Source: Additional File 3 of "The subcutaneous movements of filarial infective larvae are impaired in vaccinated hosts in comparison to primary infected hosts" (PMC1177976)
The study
The authors film infective larvae (L3) of the filarial nematode Litomosoides sigmodontis inside host tissue and compare larvae in vaccinated and primary-infected BALB/c mice. Vaccination was three inoculations of irradiated infective larvae. Mice were then challenged with 200 L3 under the skin of the right lumbar region and culled 6 hours later.

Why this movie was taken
It is the example of a larva from a vaccinated mouse. Slices of subcutaneous tissue about 50 µm thick were cut with a razor blade around the inoculation site, mounted in a drop of RPMI 1640 and filmed directly under the microscope. No stain or fluorescent marker is mentioned. It is a single view, and the caption gives two magnifications, ×100 and ×500, so the view changes during the sequence; the last frame appears to be the closer one. Recording was at 25 frames per second, for 30 s per magnification according to the methods; how this file was edited is not stated. No clock or scale bar.

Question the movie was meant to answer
How do the body and head of the larva move within the subcutaneous tissue of a vaccinated mouse, and what do the tissue and cells around it look like?

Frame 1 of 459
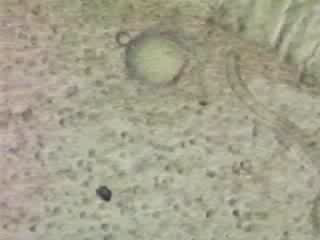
The system is a parasite in its host's skin: a third-stage larva of *Litomosoides sigmodontis* lying in living subcutaneous tissue six hours after inoculation. The larva is a slender worm whose longitudinal muscles pull against a pressurised body cavity and a flexible cuticle, so it bends rather than shortens and needs surrounding material to push against. Larvae of this species are known to leave the skin through lymphatics and reach the pleural cavity, so how they move here bears on whether they escape. In mice vaccinated with irradiated larvae, other work shows that many challenge larvae are lost early, with eosinophils and antibodies implicated. The movie asks how the body and head behave in such primed tissue.

Here the larva appears as a pale, double-edged tube, with one blunt end free of obvious constraint and the body curving away until its outline fades into the tissue. Its gentle curve is not tightly coiled, but one frame cannot show whether it is moving, or which end is the head. Many small dark bodies, probably host cells including leukocytes, are scattered through the matrix without a clear cuff on the larva; unstained, they cannot be typed. The large smooth sphere is probably a fat droplet or air bubble, and the parallel bands beyond the larva probably connective-tissue or muscle fibres.

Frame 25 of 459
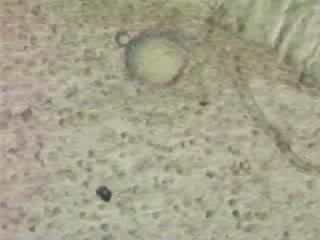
The larva is alive and actively bending: within about a second, if playback is real time, its body changes from a gentle diagonal curve to a deeper bow that turns sharply where it leaves the view. The neighbouring cells and the smooth sphere hold their places, so the larva's own muscles are driving this rather than drift of the slice. Longitudinal muscle on the inside of the bend is probably shortening while the opposite side lengthens, as in other nematodes.

The visible end loses and regains its outline, probably by moving in depth, and the body straightens briefly before the stronger bend forms. The end finishes near where it began, so this is flexing in place with no clear advance. A dark curved outline farther along, at the edge of view, disappears as the bend develops and may have been another loop of the same worm. No cells visibly gather on or move with the larva, so at this magnification they are not evidently restraining it.

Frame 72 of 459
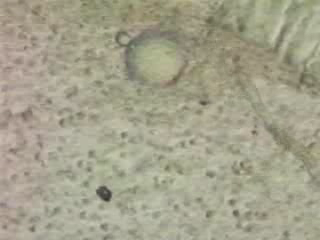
The larva reverses its bend, which suggests that the muscle on opposite sides of its body is taking turns to contract. The deep bow tightens briefly, then opens out within roughly half a second if playback is real time. The part leaving the view swings across to curve the other way, while the part near the sphere shifts toward it and then returns. By the end the body is a shallow diagonal again. In the nematode C. elegans, a small network of excitatory and inhibitory motor neurons produces such alternation (PMC7986531); the same is probably true here.

The thrust does not visibly become travel: the body sweeps sideways and back, with no clear net advance in the part we can see. Most surrounding cells stay put, so the matrix probably yields locally or leaves a little space around the worm. The larva remains vigorous, with no evident cell cuff. The portion near the sphere now fades into denser tissue, so the free end described earlier is uncertain here.

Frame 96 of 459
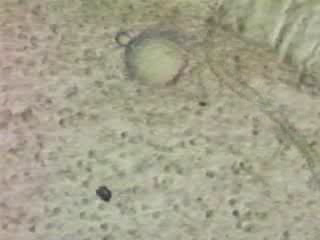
The larva keeps bending, now in smaller, quicker sways than the previous sweep. In the first third of the interval (about 0.35 s if playback is real time), its shallow diagonal becomes an arc bowed toward the fibrous bands. The arc then flattens briefly, as the part farther from the sphere swings toward the cell-strewn matrix, and forms again by the end. The stretch nearer the sphere sways too, away from the sphere, partly back, away again and finally toward it, with about half a second between its outward swings. Contraction is therefore probably passing from side to side in a quick rhythm rather than being held on one side.

The darker stretch of the body shifts sideways but stays abreast of the same host cells, so the visible part again shows no clear travel. Those cells hold their positions too, and none visibly attaches to the worm. By the end, paired edges that look like the body's continuation run into the denser tissue near the sphere, probably because that part has come into focus. No free end can be made out there, so whether it is anchored, or simply hidden, remains open.

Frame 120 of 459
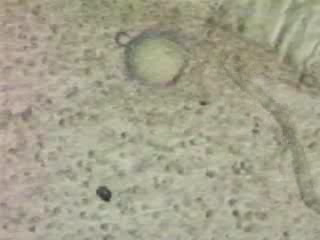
The larva now bends in two directions along its length. The part beside the fibrous bands stays bowed toward them, while the part farther from the sphere sweeps inward, toward the cell-strewn matrix. It steepens steadily through the interval, about one second if playback is real time, and in the last third a tight counter-bend comes clear where the body leaves the view. Opposite muscle sides are therefore probably active at neighbouring stretches, as in the body waves nematodes use to crawl or swim. Whether this bend travelled along the worm or was carried into view by the sweep cannot be told.

More of the body is now visible, but its dark stretch stays beside the same small host structures on the inner side of the arc, so lateral swinging explains this better than forward travel. Those structures, possibly cells, do not follow the sweep, which argues against firm attachment there. Toward the sphere, the body shifts slightly and still fades without a visible end.

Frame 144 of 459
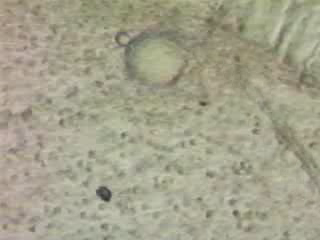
The larva unwinds the bend it had just made and briefly bends the other way, so the opposite side of its body probably takes over the contraction. The part farther from the sphere swings outward, away from the cell-strewn matrix, during the first half of the interval (about half a second if playback is real time). It passes through a nearly straight diagonal into a shallow reverse curve, then starts back and ends almost straight. The stretch nearer the sphere fades during the reversal and only partly returns, probably because it tilts out of focus.

Between the swinging parts, the dark stretch hardly moves and stays beside the same small structures on its inner side. It works like a pivot: perhaps a still point in the body wave, perhaps a place where matrix or a fibre holds the worm. I earlier took those structures' stillness as evidence against attachment; at a pivot, that argument is weak. Surrounding cells stay put, and the worm still gains no clear ground.

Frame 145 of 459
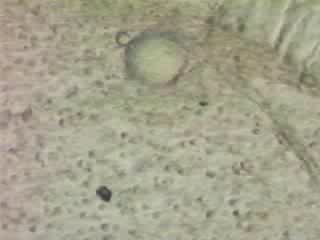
The larva makes no movement that can be separated from image noise here, as expected over a single frame, about 0.04 s if playback is real time and very short beside its half-second swings. It is caught partway through its return from the reverse curve. The stretch nearer the sphere suddenly shows clearer edges, but the tissue texture changes across the whole field in the same step, so this is probably the recording refreshing rather than the worm moving.

That weakens my earlier suggestion that this stretch had faded by tilting out of focus; some of the fading may have come from compression.

With the outline clearer, the body reads as one continuous shallow arc bowed toward the fibrous bands, so longitudinal muscle on its inner side may already be shortening again. The dark stretch remains beside the same small structures. Neighbouring cells keep their places, and no end of the worm can be seen.

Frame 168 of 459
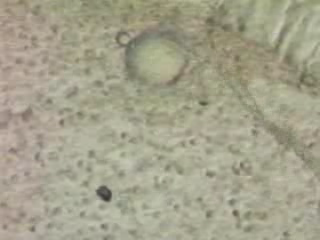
The larva deepens its bow toward the fibrous bands once more, then releases it quickly, so muscle on the inner side probably contracts and then gives way to the opposite side. The part farther from the sphere swings inward in the first sixth of the interval (about 0.16 s if playback is real time) and springs back just as fast to a shallow diagonal. Meanwhile the stretch nearer the sphere swings away from it, back toward it, and is starting away again by the end. The body ends nearly straight, with a slight reverse curve.

These movements are linked. The bend that lies nearest the sphere at about 0.2 s is found abreast of the dark stretch and then beyond it over the next half second, so it appears to travel along the worm away from the sphere. That is what a body wave would produce, with muscle contracting in sequence, although the bend is shallow by the end.

The dark stretch moves least between these swings, which fits a still point of the wave as well as a pivot, and does not show what, if anything, holds it. The paired small bodies beside it remain still even as the worm comes close. No advance, gathering of cells or end of the worm is visible.

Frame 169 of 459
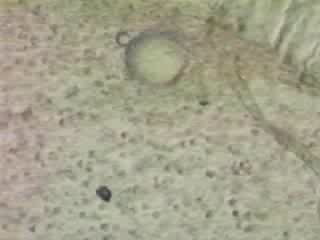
The larva makes no resolvable movement in this single-frame step, about 0.04 s if playback is real time. The dark stretch and the paired edges just beyond it, toward the sphere, keep their positions, and neighbouring cells stay put. Texture changes across the whole tissue at once, so the clearer detail again probably comes from the recording refreshing.

That detail makes the slight reverse curve easier to see: between the dark stretch and the denser tissue, the body bows gently toward the cell-strewn matrix. The muscle on the side facing the fibrous bands is therefore probably the more contracted one there. A thin dark line continues from this stretch into the dense tissue, but it was already faintly present and may be either the worm's edge or a host fibre. If it is the worm, the body is steepening away from the sphere, which fits the outward swing that had just begun. No end of the worm is visible.

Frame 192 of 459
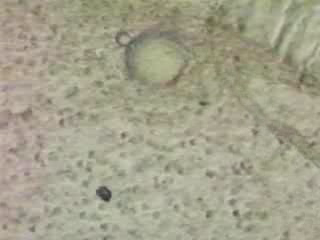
The larva passes another bend along its body, sharper than the last, which strengthens the case for a travelling wave. In the first sixth of the interval (about 0.16 s if playback is real time), its gentle reverse curve sharpens just sphereward of the dark stretch. Over the next third of a second the bend shifts through that stretch, away from the sphere, then opens, leaving a nearly straight diagonal. Muscle facing the fibrous bands probably contracts in sequence along the body, then relaxes. In other nematodes such waves push the worm opposite to their travel, here toward the sphere, but no clear advance is visible.

The dark stretch bends and moves slightly toward the fibrous bands, leaving the paired small bodies behind, so it is not the fixed pivot I suggested and is not firmly attached to them. The thin line in the denser tissue swings sphereward with the body before fading, so it was probably the worm's edge. Surrounding cells stay put.

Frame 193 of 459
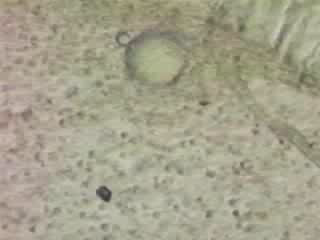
The larva makes no movement here that can be separated from the recording's refresh, as expected in a single-frame step of about 0.04 s if playback is real time. The dark stretch and the neighbouring small bodies keep their places.

The refreshed outline suggests that the body is not as straight as I described at the end of the last interval. Beyond the dark stretch, away from the sphere, it arches gently toward the fibrous bands, while the fainter part toward the sphere seems to run more steeply into the dense tissue, with a slight opposite curve between them. If that faint part is the worm, muscle on opposite sides is probably active in neighbouring stretches, which fits the travelling bend just seen. One frame cannot show whether the wave continues. No end of the larva is visible, and no host cells have gathered on it.

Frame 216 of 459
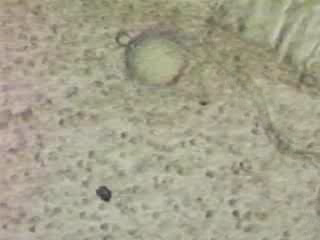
The larva sends its clearest bend yet along its body and finishes in the sharpest curve since the early bows. For roughly the first half second, if playback is real time, the arch toward the fibrous bands deepens and the part toward the sphere tilts sphereward. An opposite bend then appears near the sphere and passes outward along most of the visible body within about 0.25 s. As it settles just beyond the dark stretch, the part toward the sphere swings back and steepens and the part farther away lifts toward the bands, folding the body almost into an L with its elbow in the cell-strewn matrix. Contraction of the muscle facing the bands therefore probably spreads in sequence, away from the sphere, before gathering at the elbow.

The elbow sweeps up to or over the nearer small body, but the paired bodies beside it stay put, so no host cell is visibly dragged along. A faint line remains along the body's former course, either the edge of a space in the matrix or leftover compression. A dark outline also appears at the edge of view farther along, which supports the earlier idea of another loop of this worm. The fold brings no clear advance.

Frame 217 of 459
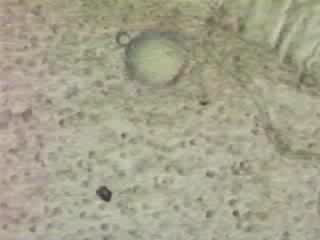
The larva holds its L-shaped fold, with no movement that can be separated from the recording's refresh, as expected over a single frame (about 0.04 s if playback is real time). The elbow stays in the cell-strewn matrix, and the part farther from the sphere still runs out of view at the same steep angle. Muscle facing the fibrous bands, on the inside of the fold, is therefore probably still contracted.

The faint line along the body's former course is mostly gone after the refresh, so it was probably leftover compression rather than the edge of a space in the matrix. It therefore gives no support for a channel worn by the worm's sweeping. The dark outline farther along, at the edge of view, is now fainter, leaving a second loop of this worm uncertain. The paired small bodies keep their places, and no host cells have gathered at the elbow.

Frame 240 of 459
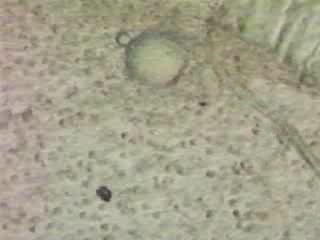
The larva unfolds its L and swings into the opposite curve, so contraction probably passes from muscle facing the fibrous bands to muscle facing the cell-strewn matrix. For the first half second or so, if playback is real time, the elbow opens and drifts only slightly farther from the sphere, toward where the body leaves view. The part nearer the sphere meanwhile tilts sphereward. The body is then almost straight, and over the last third of a second it arches gently toward the bands.

Most of this bend's travel thus came before the fold, and here it mainly relaxes where it stopped. The sequence of bends starting near the sphere and dying out farther along supports the travelling wave seen earlier. The dark stretch slides sideways toward the bands, with no clear advance toward the sphere, so the wave still finds little visible purchase. The paired small bodies stay behind as the larva pulls away, again arguing against firm attachment to them, and no host cells visibly gather on it.

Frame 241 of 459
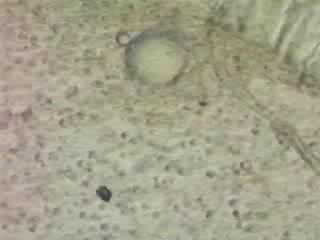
The larva makes no movement here that can be separated from the recording's refresh, as expected in a single-frame step of about 0.04 s if playback is real time. It keeps the shallow arch toward the fibrous bands that ended the last swing, so muscle facing the cell-strewn matrix is probably still slightly the more contracted.

The refreshed detail shows paired edges running from the dark stretch toward the dense tissue near the sphere, almost in line with the rest of the body. This supports reading that faint part as the same worm, now with little of the opposite curve seen there about two seconds ago. The edges still fade without a visible end. A small dark body lies against the inner side of the dark stretch, but one step cannot show whether it is a host cell touching the cuticle, a cell at another depth or part of the worm. No host cells have gathered around the larva.

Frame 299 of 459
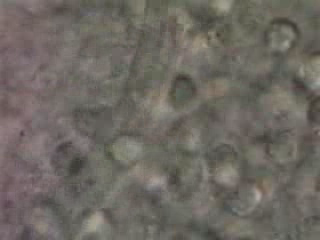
The larva deepens its arch toward the fibrous bands, then straightens, still without clear advance. The movie then dissolves to the higher magnification, so the movement cannot be followed across the change, nor the same stretch of worm recognised.

Close up, a blunt, rounded end of the larva whips from side to side. It lies obliquely across the cells, then within about a quarter second, if playback is real time, swings more than two body widths to stand steeply. It leans obliquely again about a quarter second later, and is steep once more at the end, when the end itself has passed out of view. Body-wall muscle is therefore alternating sides about every quarter to third of a second. The end pales and darkens between swings, probably as it moves through the focal plane. No structure yet shows whether it is head or tail.

Many rounded cells fill this view, which supports reading the scattered dark bodies as host cells. Many are probably leukocytes, but without stain they cannot be typed. In unvaccinated mice neutrophils also enter the skin within six hours of larval injection (PMC4844152), so crowding alone is not a mark of vaccination.

The worm's outline sweeps across several cells, including a pale one, and when it has passed they lie almost where they were. The end therefore probably moves over or under them, or slips past soft cells. Close cells qualify my earlier "no cuff" reading, but nothing here grips this end.

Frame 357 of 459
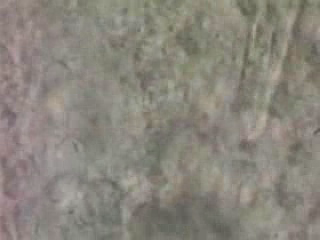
The larva keeps whipping its blunt end through the crowded cells, and in a second close view its flank draws neighbouring tissue after it. At first the body lies obliquely with the rounded end in view, then swings through about 60 degrees to stand upright within roughly a third of a second, if playback is real time. A pale cell cut by its flank looks narrower, shifts by up to about a third of its width, and looks round again almost at once. The worm's outline crosses this cell without pushing it aside, so a slight nudge is likely, but the narrowing may be overlap at a different depth rather than squeezing.

The view then dissolves to another stretch of body among different cells. There the larva swings from one oblique course to the opposite one, with granular inner lines that may be oesophagus or gut. A thin cell lying along its flank follows the retreating edge for about one body width over 0.6 s, staying against it. A rounded neighbour appears to follow for about half that distance and then stops, and cells farther away shift only slightly. The nearer tissue is therefore probably pulled elastically, while the flank cell is the best sign so far of adhesion to the cuticle, which qualifies my earlier finding that nothing gripped the worm.

A further dissolve leads to a third close view, where narrow, converging edges may be a body end. Head and tail cannot be told apart, and it need not be the end seen before.

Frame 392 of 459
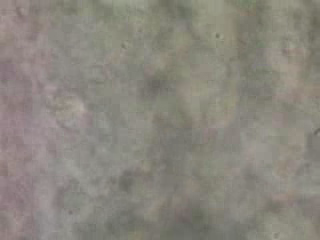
The larva swings once more near its possible end, then passes out of focus. In the first quarter second or so, if playback is real time, its paired edges tilt from steep to clearly oblique, and fine lines, perhaps gut or cuticle, show between them. Body-wall muscle is probably still contracting on alternate sides. A rounded dark host cell beside the flank becomes clearer but is not carried along.

The focal plane then seems to move to another depth: edges and cells blur across the tissue, while a pale, textured cell away from the worm sharpens in place. Broad, steeper edges suggest a return swing, but defocus makes that uncertain. A faint rounded outline appears near where the edges converged, so the earlier narrow shape may have been a section through a blunter end rather than a true taper. That possible end makes no clear advance, and the worm's disappearance from focus does not mean it has stopped.

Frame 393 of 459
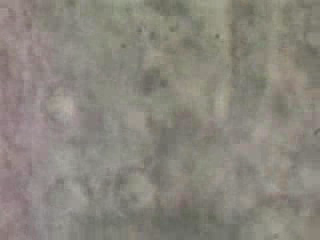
The larva makes no movement here that can be separated from the recording's refresh, as expected in a single-frame step of about 0.04 s if playback is real time. The refreshed view shows a straight, steep edge, with a fainter, roughly parallel one beyond it. If these are the worm's flanks, its body now stands much steeper than the oblique course seen before focus was lost. That supports the return swing I was unsure of, and suggests that body-wall muscle was still alternating sides while the larva was blurred.

The rounded outline where the edges converged is not seen now, but the focal plane still lies at another depth and the worm has swung since, so its absence says little. My suggestion of a blunter end neither gains nor loses here.

The dark body beside the probable flank and the pale cell farther away keep their places. Two rounded, pale outlines become clearer away from the worm, probably host cells at this depth rather than new arrivals.

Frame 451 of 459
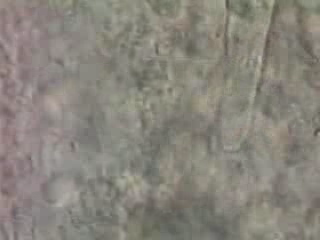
The larva probes with a blunt, rounded end, probably the head, and its body-wall muscle is still bending that end from side to side. Focus returns within the first 0.4 s, if playback is real time. The end then pulls back and swings away from the pale host cell, reaches forward between the host cells by about one body width over roughly 1 s, and finally swings toward the pale cell. Compared with where the tip first came into focus, the net gain is only about a third of a body width. The forward reach may be a thrust from muscle farther back, or a bend straightening into the focal plane, so this is not clear migration.

The rounded outline supports my earlier suggestion of a blunter end; the sharp taper was probably a partial section. Lines inside the body, perhaps oesophagus or gut, appear during the reach but stop short of the tip, and no structure seen here settles head versus tail.

The pale cell and its granular neighbours stay put, and no cells visibly cap the end or travel with it. Host cells are therefore close, but show no sign of immobilising the larva here.

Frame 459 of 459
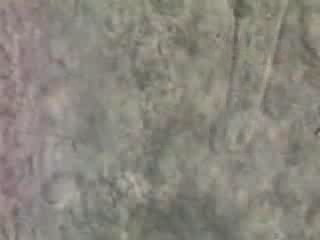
The larva is still bending as the movie ends. In about 0.3 s, if playback is real time, the shaft behind its blunt end swings away from the pale host cell by roughly a quarter of its width, while the tip lags and keeps nearly the same place. The body therefore leans more, reversing the last swing toward the pale cell, probably because body-wall muscle farther back is contracting on the other side. The tip may be held lightly by matrix, or may simply lie near a still point of the bend.

The far flank comes up against a rounded host cell, which stays put, as do the other neighbours. The tip's outline weakens, from a slight tilt or from compression, so its inner detail cannot settle head versus tail.

Across the movie, the larva in this vaccinated mouse remains vigorous among close host cells without clear progress. Whether vaccination limits its travel cannot be judged without the primary-infected comparison.

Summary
A filarial infective larva moves by shortening longitudinal muscle on alternate sides of a pressurised body, so it bends and must push against its surroundings to advance. This larva bent throughout the roughly 18 s movie (real-time playback assumed). At low magnification, for the first 10 s, it bowed deeply within 1 s, reversed by about 3 s, and kept swinging between opposite curves. The stretch near the sphere swayed about every 0.6 s. The same rhythm reached the body farther along about a quarter second later, so bends travelled away from the sphere, most clearly at about 6, 7 and 8.4 s. The last ended in a sharp L-shaped fold. The visible part made no clear advance.

Three close views follow, joined by dissolves at about 10–11, 13 and 14 s. In the first, a blunt end whipped from side to side across rounded host cells, more than two body widths in a quarter second, and left them almost in place. In the second, a thin cell followed the worm's flank for about one body width, while a rounded neighbour followed partway and stopped. In the third, after focus was lost at about 15 s, a blunt end, probably the head, probed at about 16–18 s. No cells visibly capped this end or travelled with it.

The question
The movie answers this partly. It clearly shows the body bending vigorously without visible travel (frames 1–260). The head is less certain: blunt ends swing widely (frames 271–317) and probe between cells (frames 395–459), but no structure distinguishes head from tail, and the views need not show the same end. Many cells surround the larva without visibly immobilising it, and one may adhere (frames 328–348). They are probably leukocytes, but cannot be typed without stain; neutrophils also enter unvaccinated skin by six hours (PMC4844152).

Ten seconds without advance is weak evidence of restraint. In living mouse ear skin, larvae of this species spend most of their time making short back-and-forth movements between bursts of about 106 µm/min (PMC6603047). In the same study's recordings, another larva in subcutaneous tissue forms large S-shaped bends that its caption says carry it forward, whereas the head of another larva from a vaccinated mouse oscillates only slightly in a dense matrix. This larva moves far more than that head. One larva in a cut slice cannot show that vaccination alters movement.

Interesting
1. Bends travelled repeatedly away from the sphere without clear advance (frames 146–162, 170–182 and 205–217). The wave may slip in loose matrix, or tissue out of view may hold the worm. I am fairly confident in the wave, especially after frame 128, and not in the cause of its failure to propel. Tracking whole larvae in intact skin and in gels of graded stiffness would test this.

2. A thin flank cell kept with the retreating worm while a rounded neighbour followed partway and stopped (frames 330–346). The cell may adhere, or be drawn along by stretched matrix. The shared movement is convincing, adhesion less so, although the study's recording of a nearly freed larva shows cells clinging to the cuticle. Labelled eosinophils, neutrophils and macrophages, filmed with and without adhesion blockade, could separate these.

3. The blunt tip lagged while the shaft swung (frames 451–459). It may be lightly gripped, or near a still point of the bend. My confidence is low, since this lasts only 0.3 s. Longer focal stacks with labelled collagen, and orientation from head anatomy, would help.

